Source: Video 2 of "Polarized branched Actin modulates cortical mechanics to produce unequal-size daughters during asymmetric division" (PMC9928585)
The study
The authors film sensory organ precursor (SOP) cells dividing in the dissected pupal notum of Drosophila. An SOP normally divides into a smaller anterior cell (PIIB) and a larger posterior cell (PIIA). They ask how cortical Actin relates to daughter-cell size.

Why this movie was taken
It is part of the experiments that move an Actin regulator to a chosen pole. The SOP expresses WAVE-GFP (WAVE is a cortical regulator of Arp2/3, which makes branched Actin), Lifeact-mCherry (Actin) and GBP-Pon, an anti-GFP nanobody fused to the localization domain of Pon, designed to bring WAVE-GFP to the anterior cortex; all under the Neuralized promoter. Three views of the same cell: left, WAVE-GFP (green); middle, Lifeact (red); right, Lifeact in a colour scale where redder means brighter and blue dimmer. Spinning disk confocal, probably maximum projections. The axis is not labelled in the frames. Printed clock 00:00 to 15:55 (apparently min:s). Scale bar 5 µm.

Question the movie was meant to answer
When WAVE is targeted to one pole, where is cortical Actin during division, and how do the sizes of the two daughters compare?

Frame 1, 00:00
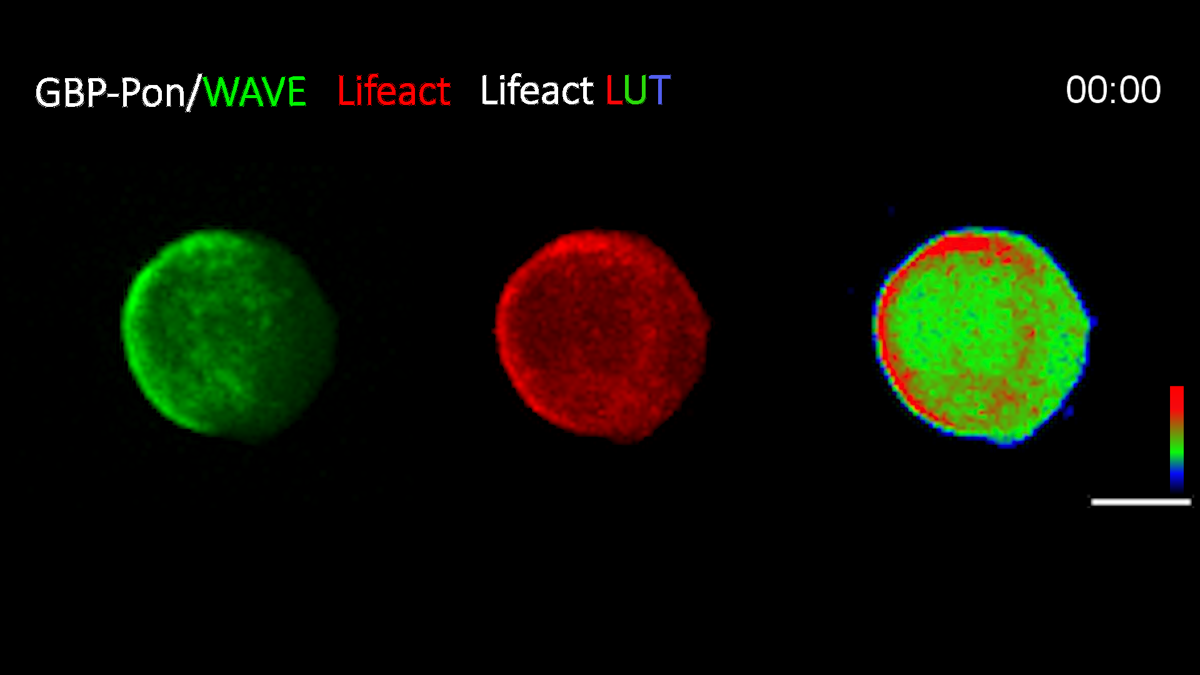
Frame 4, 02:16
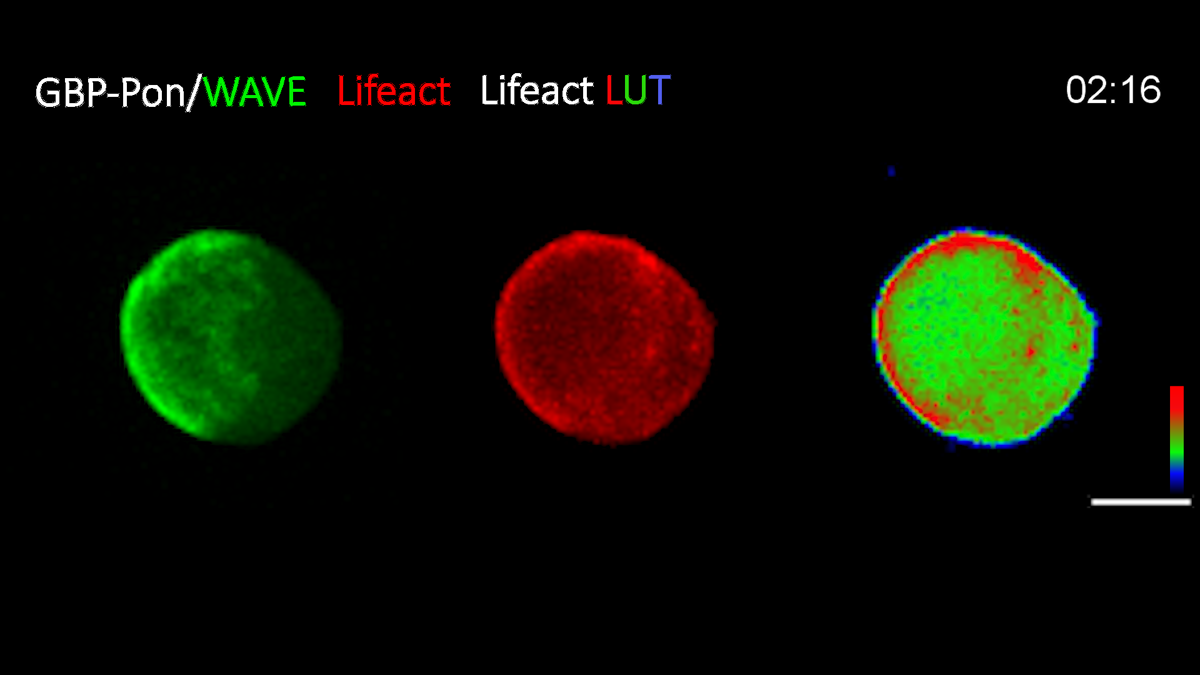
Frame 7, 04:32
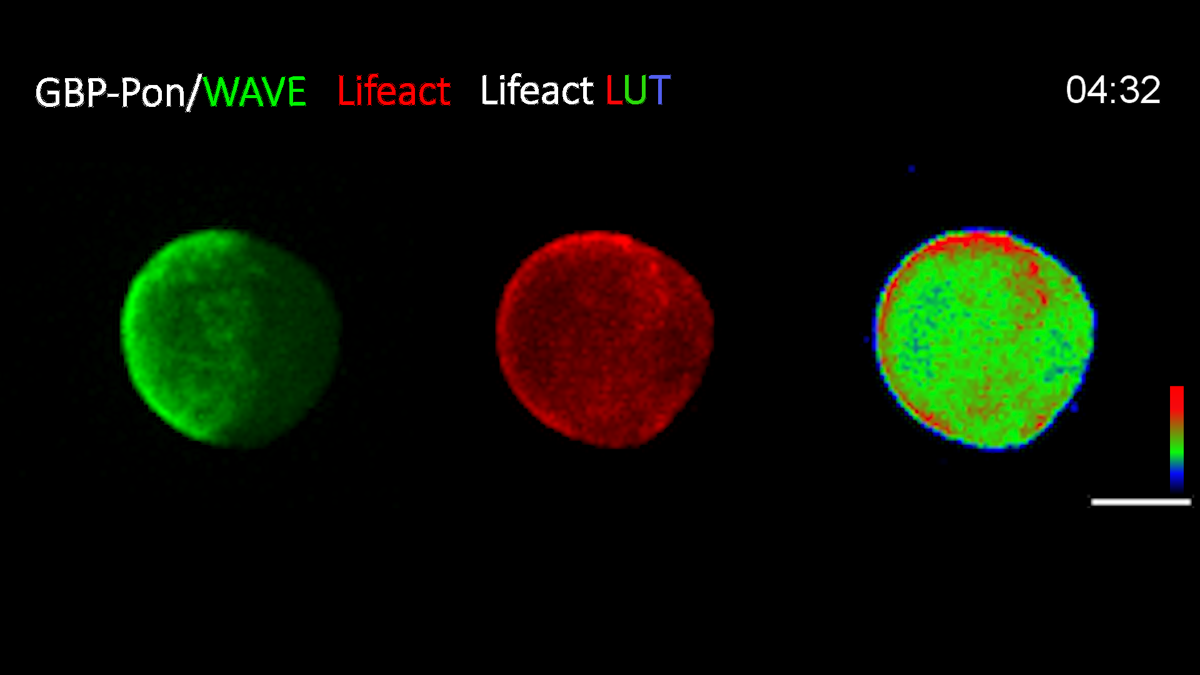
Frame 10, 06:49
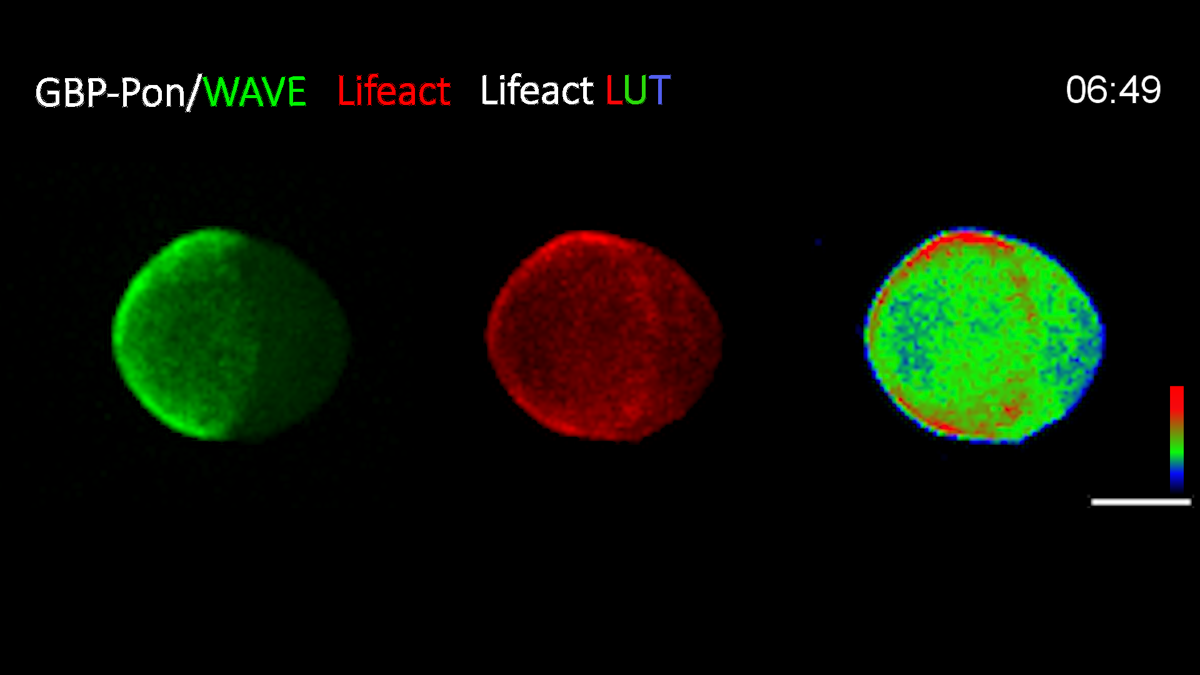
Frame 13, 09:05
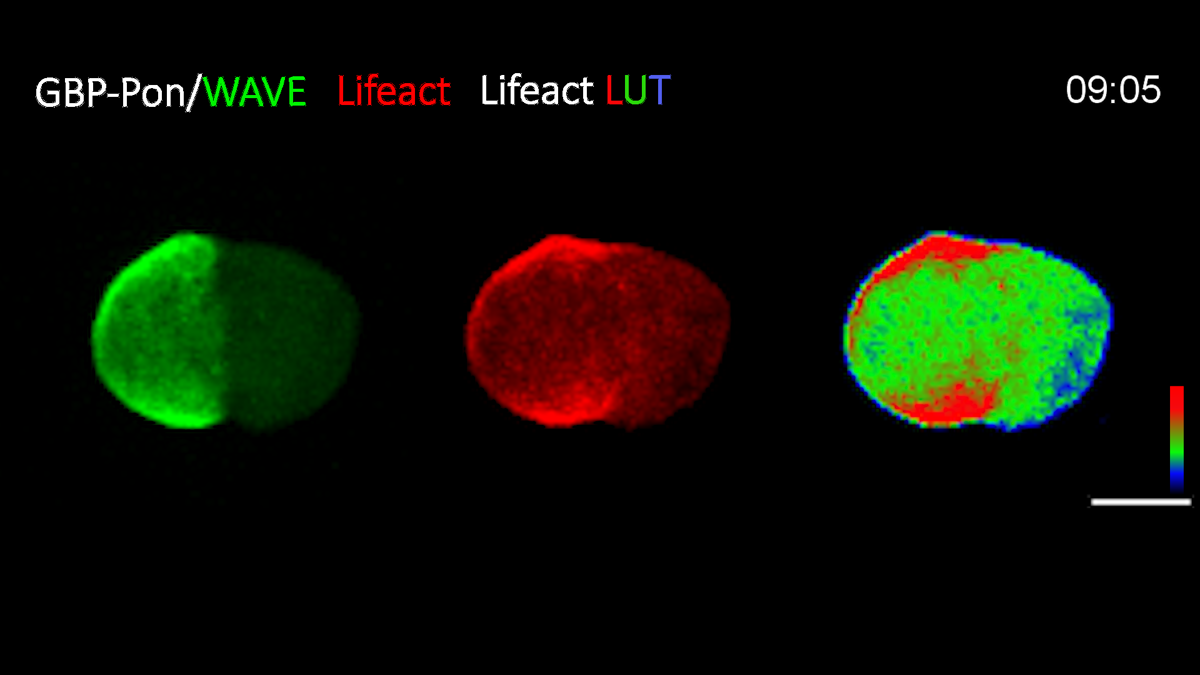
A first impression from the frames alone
Actin leaves and returns at the WAVE pole out of phase with WAVE. Seen: the WAVE cap persists at 04:32 and 06:49 while the Lifeact rim at its centre thins. At 11:22 Lifeact is thick there again although WAVE at the pole has weakened. Inference: the captured regulator biases which pole rebuilds Actin but does not set the level at each moment. A mitotic clock or anaphase signal (Rac/Arp2/3 gating, phosphatase-based polar relaxation, or flow) may decide when captured WAVE is productive, so recruited WAVE may not equal active WAVE.

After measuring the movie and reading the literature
Actin dips and returns beneath a lasting WAVE cap
In one filmed fly cell, Actin at the pole holding the tethered activator WAVE fell by about a third and came back while WAVE did not follow; why is untested, and one normal cell without the tether shows a faster dip and return at its own Actin-rich pole.

What could not be tested comes first. No file follows both WAVE and Actin in a second cell, marks anaphase in this genotype with Lifeact, or reports Arp2/3 or Rac activity. The cause is therefore open, and the finding stands on 1 of 1 cell at eight times.

In that cell WAVE is tethered to the presumed anterior cortex. Polar Lifeact fell from 205 to 133 by 6:49 and rose to 184 at 11:22, while WAVE went 214, 224, 234, 207, 184, 165. Over a 16 um arc WAVE stayed level from 2:16 to 11:22, while Lifeact fell 15% and recovered. Recovery excludes simple bleaching, the pole-to-cell ratio dips as well, and edge sharpness does not change at the dip. The first reader's observation is right. It is not a general rule: at 13:38 Lifeact drops again, with WAVE falling, and from 9:05 the two signals match well along the contour.

Ordinary cortical change explains part of this. As the cell begins to lengthen, the opposite pole loses Actin and the sides start to gain it. In Video 1, one cell without the tether, the Actin-rich posterior pole falls from 194 to about 145-149, 90 at a bleb, and returns to 181. The paper's phalloidin panels show faint poles in anaphase and posterior recovery later. Similar polar clearing is known in neuroblasts and HeLa cells. On this reading WAVE biases which pole rebuilds and does not prevent clearing.

Several measurements go against it. Most of the fall at the WAVE pole comes before any lengthening, when the opposite pole does not fall (91, 104, 89) and lateral Actin does not rise. The wild-type dip is faster. Video 3 shows no return, though its Lifeact is an optogenetic bait. Early local loss leaves room for stage-gated WAVE activity. But the pole was Actin-rich under WAVE at 0:00, the paper shows Actin with WAVE in a round cell, and Lifeact cannot tell branched from formin-made filaments, the latter dominant in the mitotic cortex of this tissue. I put ordinary clearing at 55% and gating at 15%.

Fig. 3a shows this cell but omits 4:32, 6:49 and 11:22; I found no WAVE-Actin time course in what I opened. Needed: many cells timed by histone, single planes, Arp2/3 and active-Rac sensors, and Lifeact during WAVE recruitment at set stages; Video 4 lacks Lifeact.

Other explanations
1. Stage-dependent productivity of captured WAVE (Rac/Arp2/3 gating), about 15%. For: early loss is confined to the WAVE pole; arc WAVE is level from 2:16 to 11:22 while arc Lifeact dips and returns. Against: the pole is Actin-rich with WAVE at 0:00, and the paper shows anterior Actin with WAVE in a round cell (Extended Data Fig. 5i,j; stage not stated in the passages read). Lifeact shows all F-Actin, so activity is not measured.
2. Local settling of the cortex before anaphase while WAVE is still loading (arc WAVE 142 to 170), then clearing; about 12%. For: two-part timing. Against: no stage marker, one cell.
3. Flow of Actin and part of WAVE from pole to side, about 8%. For: WAVE at 6-8 um rises 149, 177, 195 from 4:32 to 9:05 while it falls at the pole. Against: Lifeact at 6-8 um does not rise before 6:49 (165, 153, 147), so flow does not explain the early loss.
4. Imaging (focus, projection, bleaching, scaling), about 10%. For: coarse sampling, projection. Against: Lifeact returns, pole/mean ratio dips, edge sharpness steady through 11:22.

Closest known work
Nearest: PMC8641948 (opened): neuroblast F-actin accumulated apically moves toward the furrow shortly after anaphase onset; same loss from an Actin-rich pole, no tethered nucleator. PMC8490981 (opened): HeLa early-anaphase polar Actin clearance, needing Aurora B and independent of the ring. PMC10331462 (opened): endogenous apical SCAR (WAVE) in mitotic neuroblasts, with protrusions lost after anaphase onset; native, not a held cap with falling Actin. PMC4359025 (opened): in notum epithelium mitotic entry switches nucleation from Arp2/3 to Dia, and SCAR or Arp3 RNAi spares the mitotic cortex; entry, no recruitment. PMC5680339 (opened): polar Myosin clearing around anaphase onset. Source PMC9928585. PMC7705106 abstract only. Left as new: a dip and return of polar Actin while WAVE is held there by a tether, in one cell.

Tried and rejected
Bleaching alone: rejected, Lifeact returns and the pole/mean ratio dips. Gross defocus at 6:49: no change in edge rise. Repeated frames: real, reduce n to 8, do not create the dip. WAVE leaving first: not seen, arc WAVE is level at the dip, although WAVE at the very pole falls 182 to 160 from 4:32 to 6:49. Common clearing as the full cause: rejected for the early part, since the opposite pole and sides do not follow before 4:32. Two Video 1 measurements were discarded or superseded: one mask missed the visible posterior enrichment and one was noisy; the stricter mask recovers it. Video 3: both poles fall without return, reported as against, weak because Lifeact is the bait. Furrow positions before 9:05 are not meaningful.

